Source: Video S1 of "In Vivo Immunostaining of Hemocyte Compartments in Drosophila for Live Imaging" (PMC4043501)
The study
The authors develop a way to hold living Drosophila larvae still for confocal imaging, using the acetylcholinesterase inhibitor Dichlorvos, and to combine genetic reporters with injected antibodies to label blood cells (hemocytes) in place.

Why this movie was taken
It is the time-lapse test of the immobilization method, without antibody staining. An R3-Hml>GFP larva (Hml.delta-GAL4 driving 2xEGFP) was placed in Dichlorvos diluted 1:1000 in Ringer's solution for 5 min, then mounted under Voltalef oil on a glue-coated glass-bottom dish. Green is GFP, used to mark plasmatocytes; the caption says the sessile hematopoietic tissue is shown, that is, hemocytes attached beneath the epidermis. Single panel; each frame is a stack of 5 confocal slices, combined in ImageJ. 50 frames represent 20 min of recording (about 24 s per frame if evenly spaced), played at 5 frames per second. No clock or scale bar is printed; exact larval stage and body region are not stated for this movie.

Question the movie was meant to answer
How do the GFP-marked hemocytes, and the larva itself, behave over the recording after this treatment?

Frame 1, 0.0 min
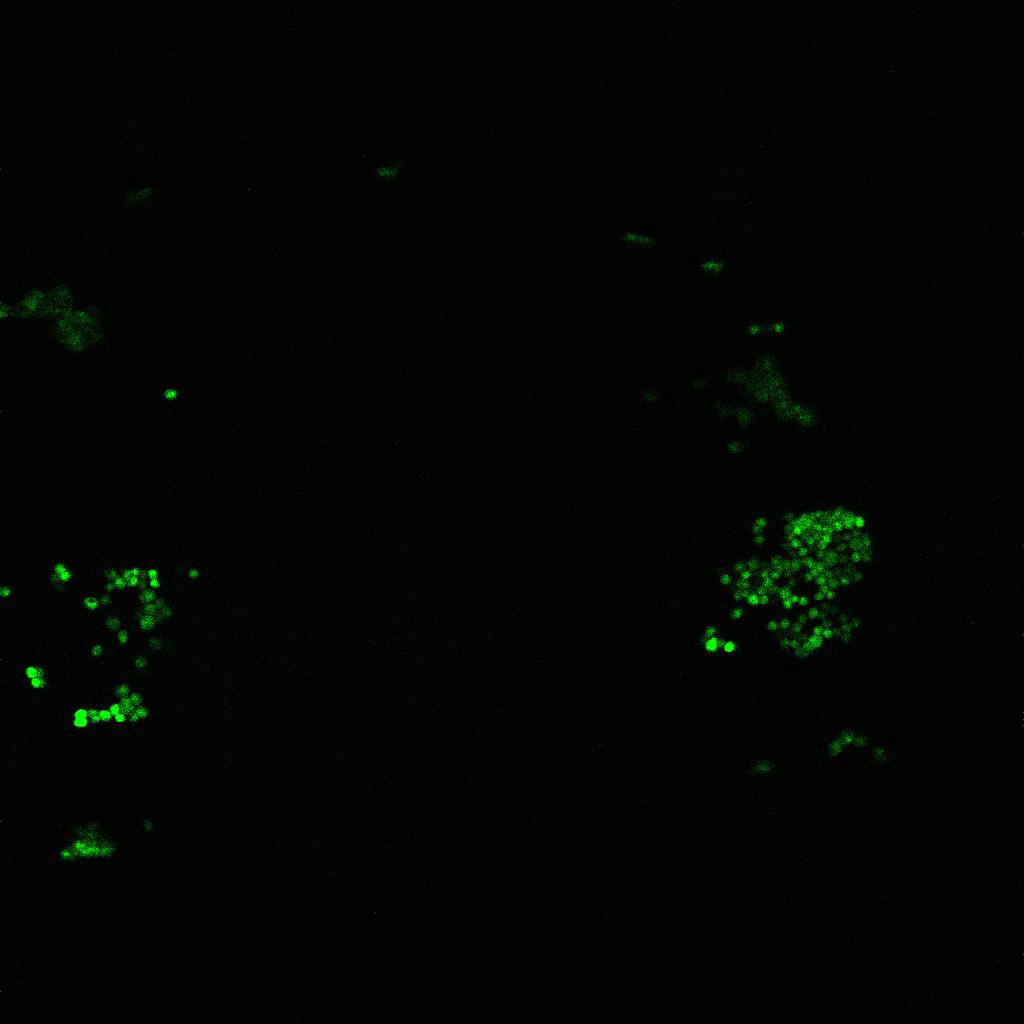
Larval plasmatocytes, the macrophage-like blood cells of Drosophila, divide their time between two compartments: some drift in the hemolymph, while others rest against the inner face of the epidermis in segmentally repeated patches. From other work, these sessile cells are held by adhesion and by local cues, including signals from peripheral neurons, and they proliferate there and exchange with the circulating pool. Body-wall contractions normally shake the patches and stir the hemolymph. Dichlorvos blocks acetylcholinesterase, so acetylcholine builds up at central cholinergic synapses. Since fly motor neurons release glutamate onto muscle, the paralysis probably comes from disrupted motor drive. The test is whether the body wall stays still while the blood cells remain in place and still able to move.

At the start the sessile compartment is intact. Hml-driven GFP marks one dense patch of dozens of rounded plasmatocytes and a looser group across a nearly empty stretch, a spacing that fits neighbouring segments. Gaps and small satellite groups show that the patch is an assembly of individual cells, not a sealed tissue. GFP level varies between cells, although the faint, blurred clusters probably lie out of focus on the curved body wall. A few isolated signals are drawn out lengthwise; they could be elongated cells or cells moving during the scan, which one frame cannot decide.

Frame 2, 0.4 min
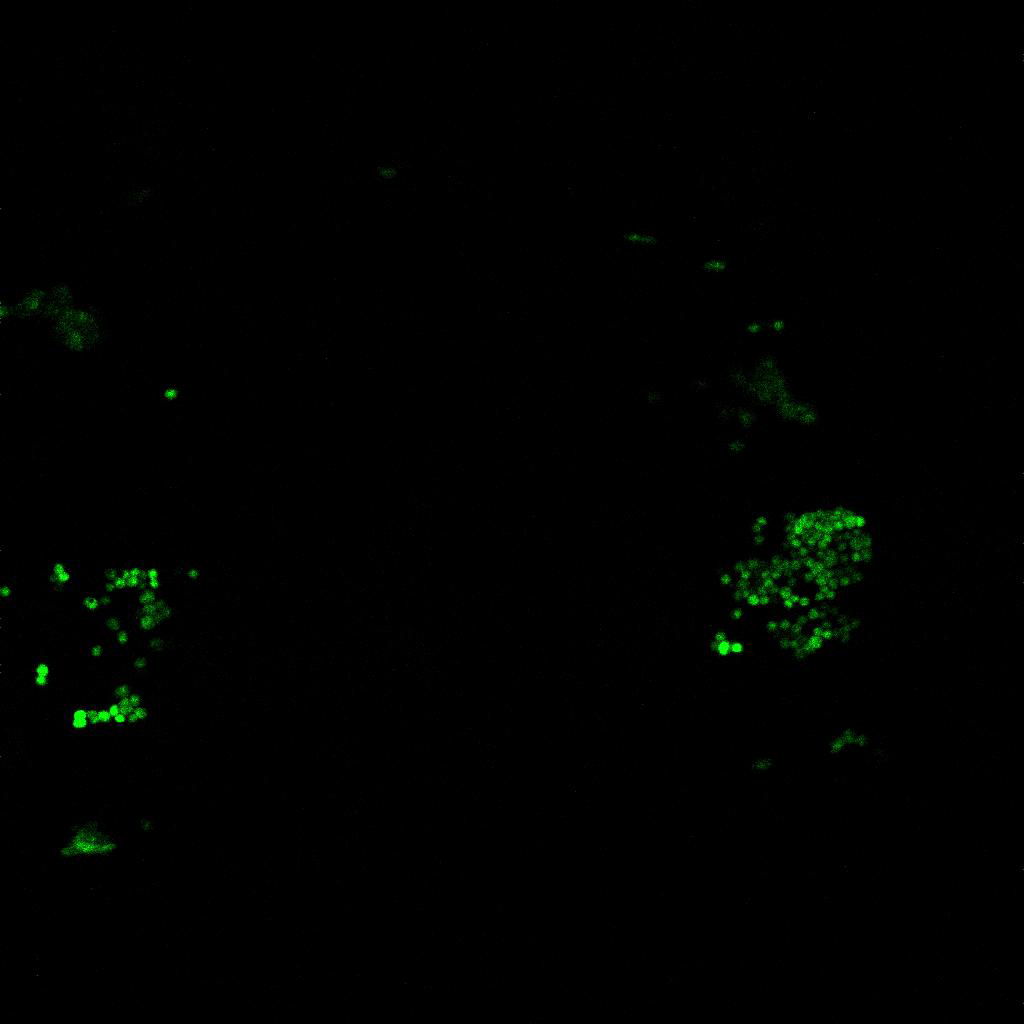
The body wall is holding still while a few loosely attached plasmatocytes shift beneath it. Cells in the dense patch keep nearly the same neighbours and gaps, as expected if paralysis has stopped contractions and adhesion holds the sessile cells in place. The very bright trio beside that patch moves toward it by up to about a cell diameter, its two brightest members drawing closer. In the other segment, a bright pair shifts in the same direction and pivots, while the nearby chain of cells stays put.

Since only these groups move, local cell displacement explains it better than whole-body drift. A cell diameter in 24 s is fast for crawling, so hemolymph probably nudges weakly tethered cells, though active movement cannot be excluded from one interval. Their strong GFP signal does not itself show why they are mobile.

Two of the lengthwise signals stay elongated almost in place, making stretched cells likelier than scan motion.

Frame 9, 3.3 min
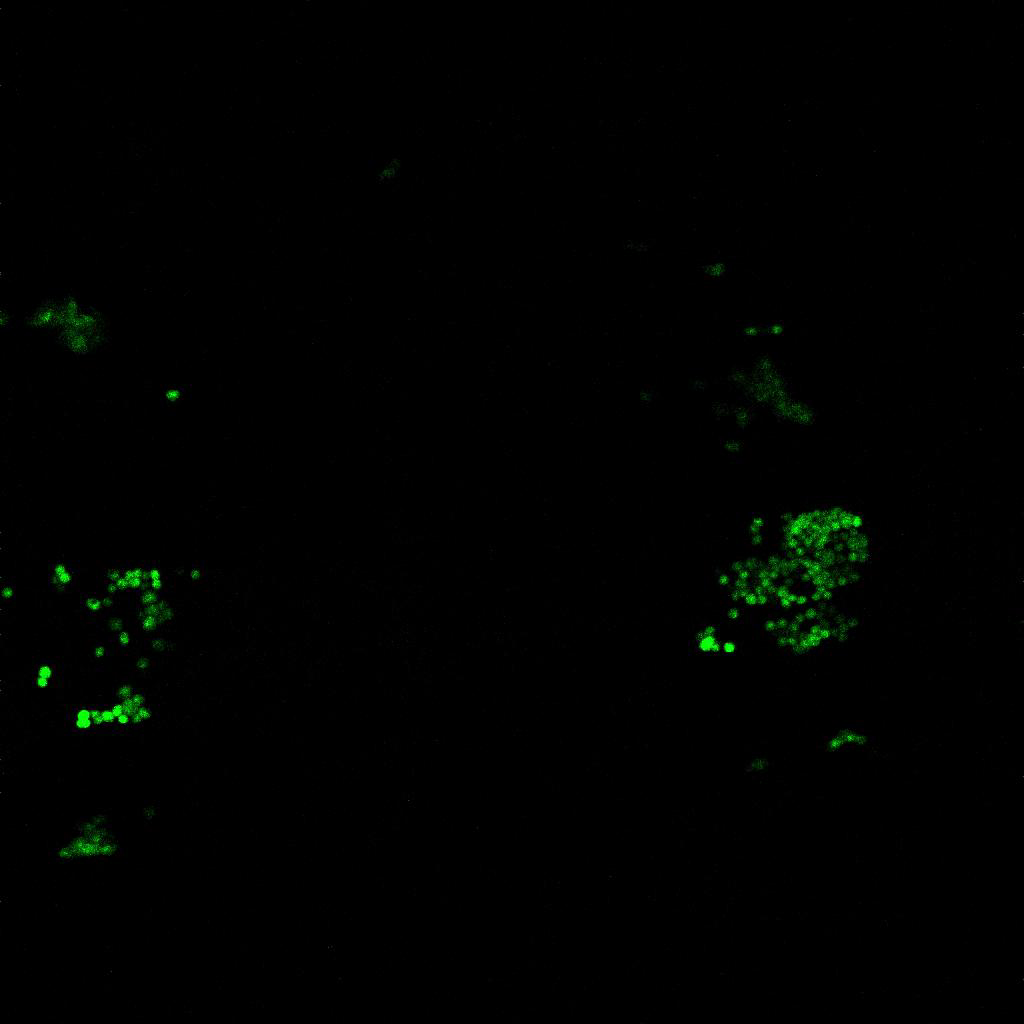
The sessile plasmatocytes stay anchored while the paralysed body wall settles slightly beneath them. Cells in the dense patch keep their neighbours and gaps, but the two segmental groups come closer by roughly half a cell diameter, each moving as a unit. This probably reflects slight relaxation or residual muscle tone, since a contraction wave would be larger and would displace the tissue abruptly.

The bright cells beside the dense patch still move independently of it. They make small back-and-forth shifts and end more than a cell diameter farther out, and the gap between the two brightest widens, mostly late. That reversal weakens any reading of the earlier approach as directed joining of the patch. Hemolymph tugging on weakly tethered cells fits the wavering, though the separating pair could also be crawling. The bright pair in the other segment now mostly rides with its group.

One isolated stretched cell nearly vanishes after 1.6 min while its neighbours persist, so it more likely left the imaged depth or detached than lost GFP.

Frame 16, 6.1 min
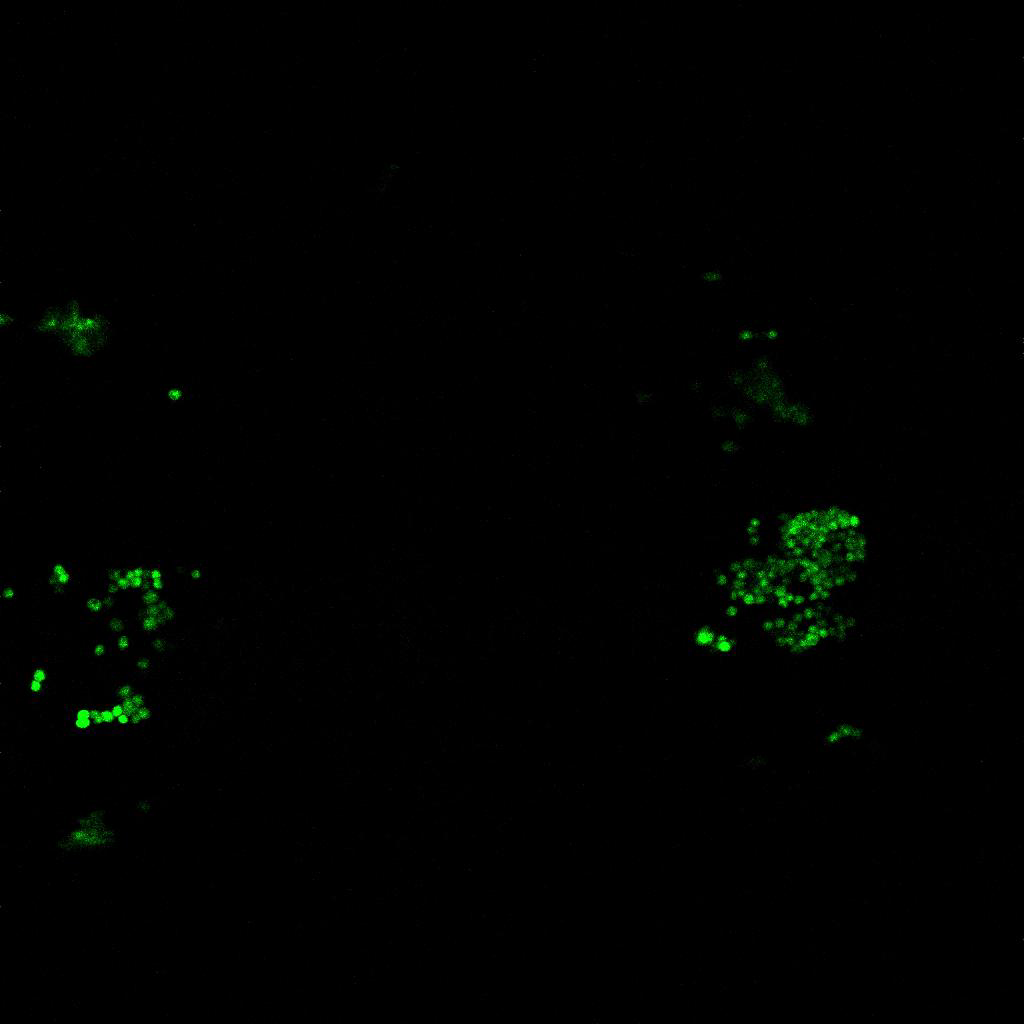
Adhesion still holds the sessile plasmatocytes in place, while hemolymph probably keeps tugging at the few loose ones. The dense patch keeps its neighbours and gaps, and the segmental groups draw together only slightly. On the lower flank, cells shift inward by about half to one cell diameter and the outermost ones fade. The other segment's upper cluster also shifts inward by about half a diameter but brightens slightly. The body wall is probably rounding or tilting a little, so that its lower side leaves the imaged depth while its upper side does not, as slow changes in muscle tone or settling could cause.

The bright pair in the sparser segment swings outward near 4.9 min, returns, then shifts out again beside a fixed chain, so it no longer simply rides with its group. The bright cells beside the dense patch swing the same way near 4.9 min. Matching movement in separate segments favours shared fluid motion over independent crawling. This bright cluster spreads at 5.3–5.7 min, then tightens; overlapping cells or a brief visitor could explain that. Another cluster appears near the far margin only around 5.3 min, perhaps drifting in circulation.

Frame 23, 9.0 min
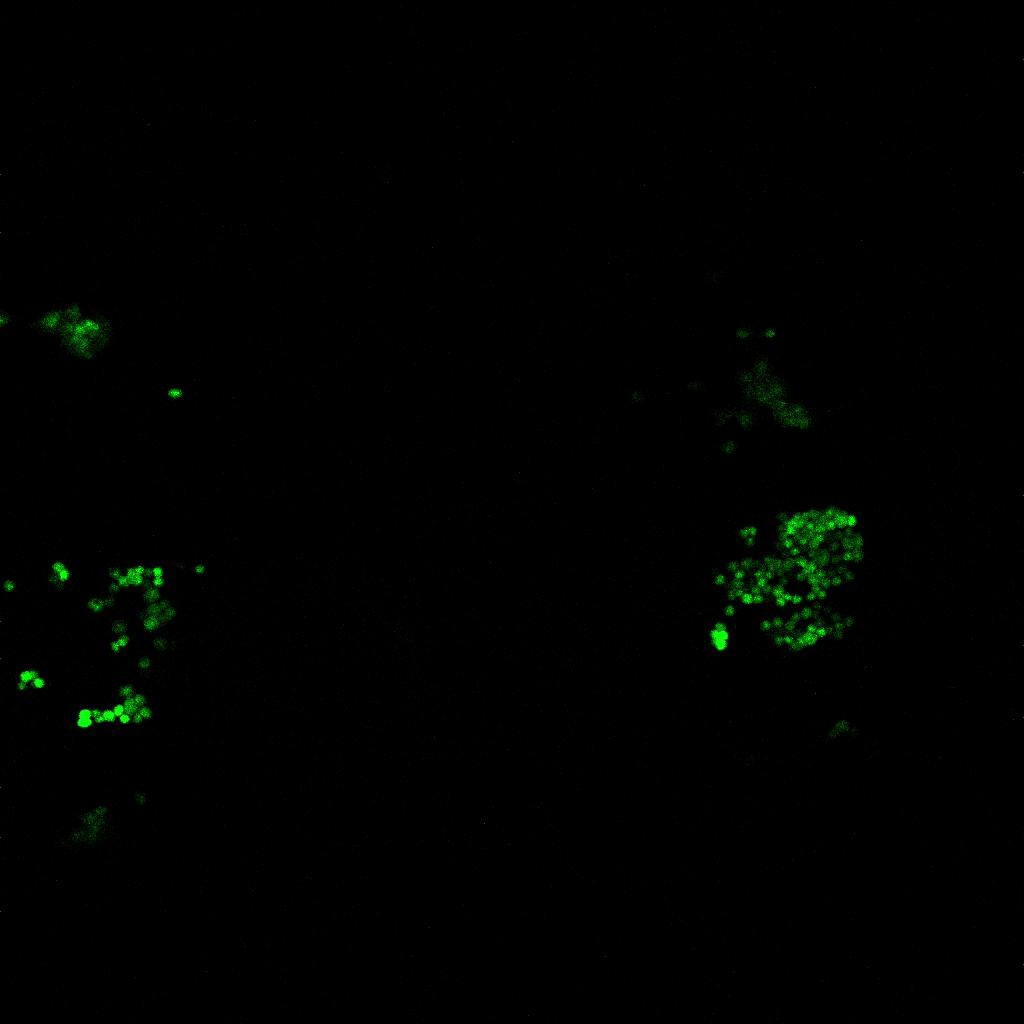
The loose plasmatocytes now behave like small clumps of cells on a flexible tether, while a few settled cells change neighbours around an otherwise unchanged dense patch. Beside that patch, the bright outer clump wobbles until 8.2 min, opens into a short chain of about five cells at 8.6 min, then folds inward by 9.0 min against a companion cell that barely moved and is probably the anchor. The earlier "trio" therefore likely contained overlapping cells. The other segment's bright pair shifts inward around 6.9 min and back by 8.2, separates at 8.6 and shows three or four cells at 9.0. Opening at the same time in both segments again suggests a hemolymph pulse, though its source is not visible.

In the sparser segment, two separate cells about two and a half diameters apart draw together and touch by 9.0 min. One covers about one and a half diameters in 2 min while the cells around it stay put, slow and directed enough for crawling, although a gentle pull remains possible. At 6.5 min, a trio just off the dense patch folds from a column into a triangle within 24 s, as the upper flank cluster near it steps by about half a diameter. A small local body-wall movement could explain both.

The segments draw together only slightly. The lower flank still shifts inward and dims while the other segment's upper cluster hardly moves, so slight rolling or uneven settling seems likelier than symmetric narrowing.

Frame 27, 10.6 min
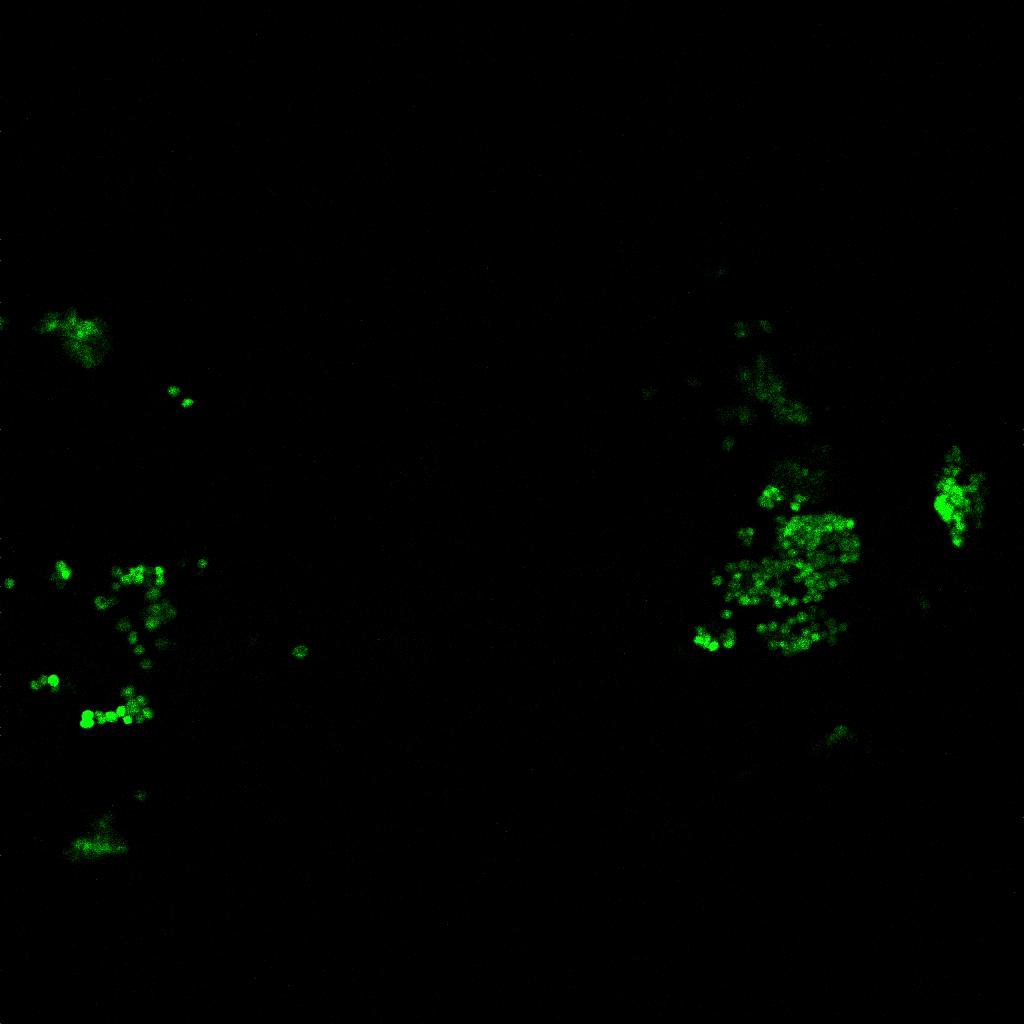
Internal fluid or organ movement has probably carried a large batch of loose plasmatocytes into the imaged layer, while adhesion keeps the dense patch fixed. Between 10.2 and 10.6 min, a compact mass of a few dozen cells appears beside the dense patch, a smaller clump with blurred cells behind it appears along the patch's edge, and a lone cell arrives between segments. Division or new GFP expression could not produce this in 24 s. A few cells seen briefly near the mass's position at 9.8 min were gone by 10.2, which fits drifting cells. The mass could be circulating aggregates, detached sessile cells or deeper cells pushed into focus.

The tethered clumps respond too: the one beside the patch reopens away from its anchor, while the other segment's clump swings outward until 10.2 min and then snaps back. In that segment, the two settled cells that had drawn together are displaced by up to two cell diameters across their group, so some attached cells hold only weakly. The dense patch shifts by less than a cell diameter. At the same moment the outer part of the lower flank cluster comes back into view while a single cell beside it hardly moves, as expected if the body wall tilts. The surge and the tilt arriving together suggest that residual muscle activity or an organ shift drove both, although the movie does not show which.

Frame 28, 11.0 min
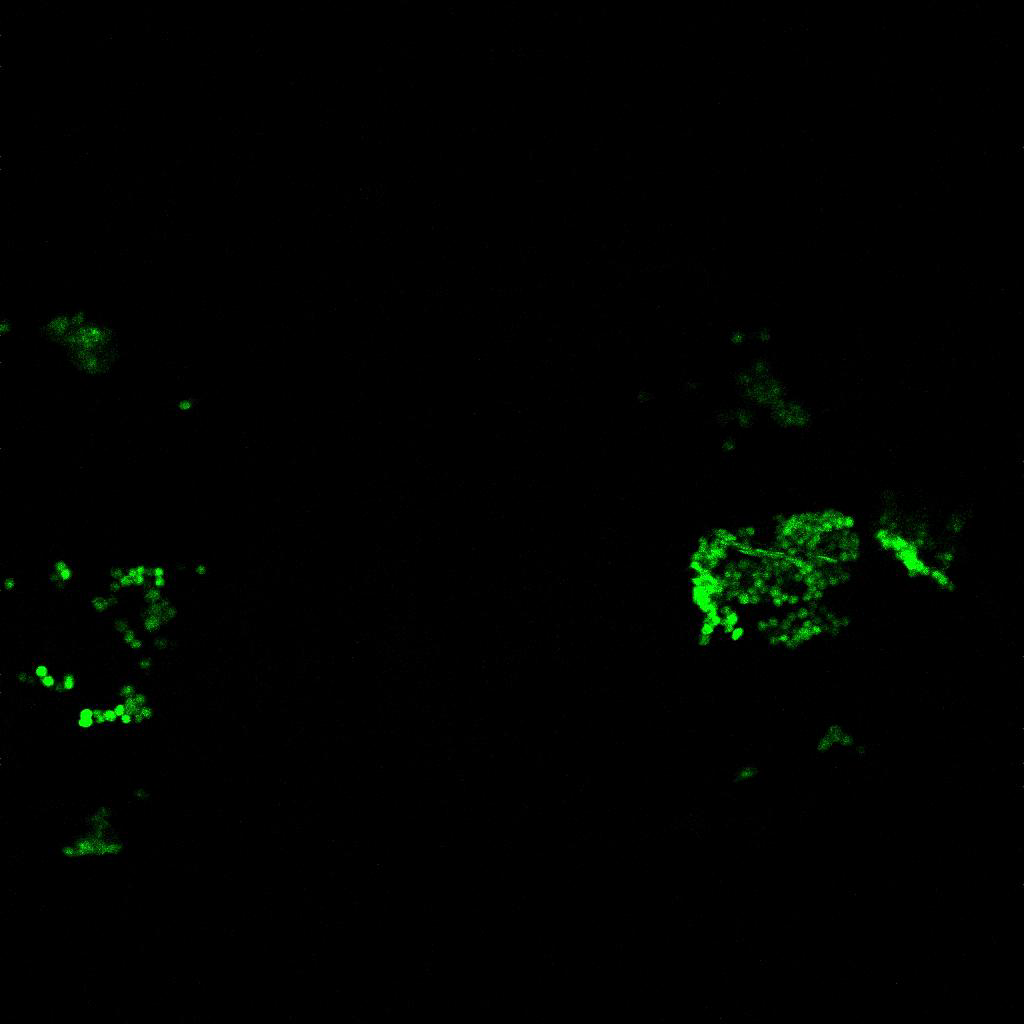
Internal flow or organ movement is probably still sweeping loose plasmatocytes through the body cavity, while the sessile cells stay attached. Beside the dense patch, the compact mass gives way to a narrow oblique band closer to the patch, and the clump with blurred cells along the patch's edge leaves that spot. A curved band of bright cells now lines the patch's opposite side, and the lone cell between segments is gone. In 24 s this means transport, though one interval cannot show which cells went where, or whether the new band has adhered.

Fine, slightly slanted streaks, thinner than a cell, cross the patch. They are probably cells sheared by fast travel during the scan, though thin stretched cells remain possible. The patch's own cells stay round among the same neighbours.

The new band overlaps the nearby tethered clump, so its members can no longer be traced. The other segment's clump opens again, with one cell farther out, beside a fixed chain.

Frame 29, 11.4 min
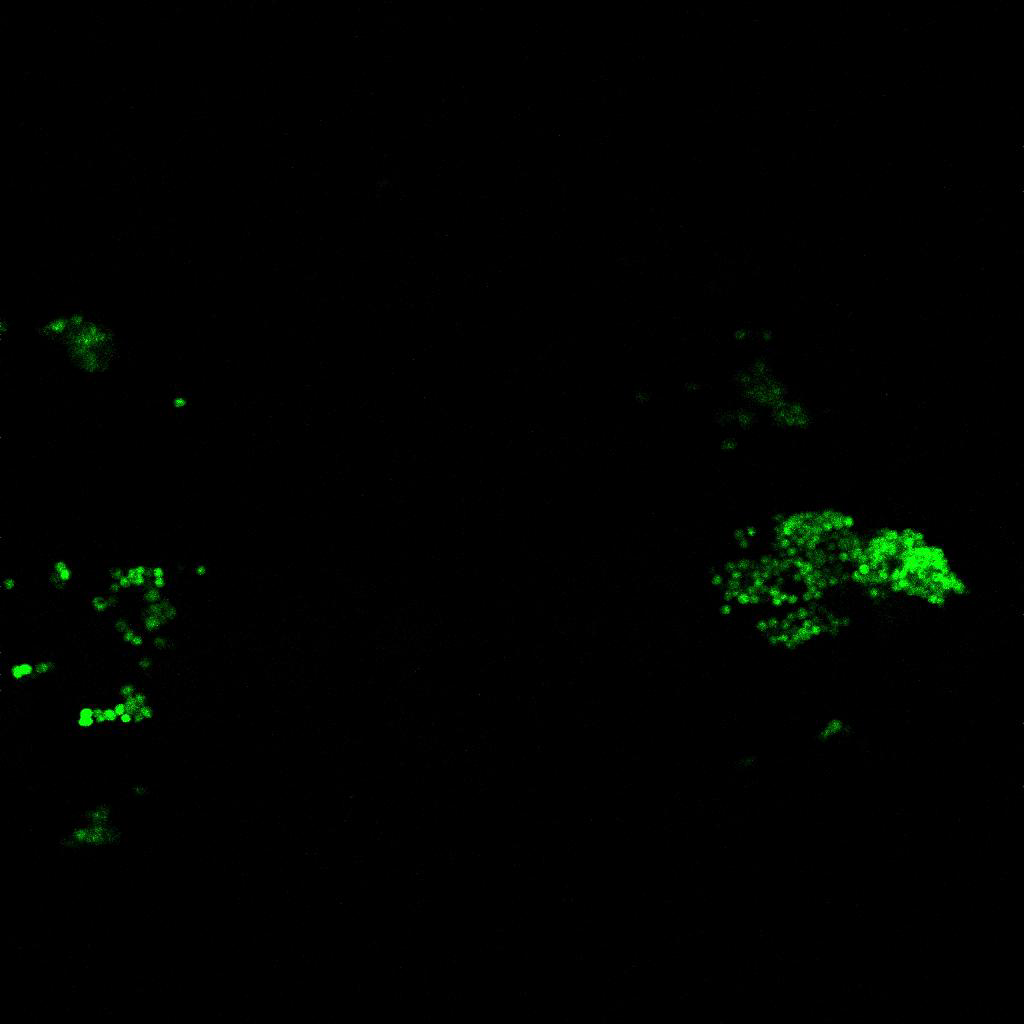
Loose plasmatocytes are still being carried past the sessile patch, and even the cells that looked tethered have now gone with them. The curved band lining one side of the patch disappears within 24 s, so it had not firmly adhered. On the opposite side, the narrow oblique band gives way to a packed mass of dozens of round cells touching the patch. Some may have crossed from the lost band, pushed by hemolymph or organ movement, but one interval cannot trace them, and contact alone does not show adhesion.

The bright clump and its companion are no longer visible at their old position, so calling that companion a stable anchor now looks wrong. The patch's own cells keep their neighbours. The streaks vanish, favouring rapidly moving cells over stretched ones.

In the other segment, the loose clump swings outward by about two cell diameters beside the unmoved chain. The lower flank clusters shift inward and dim again, so the body wall there probably rocks slightly rather than settling steadily.

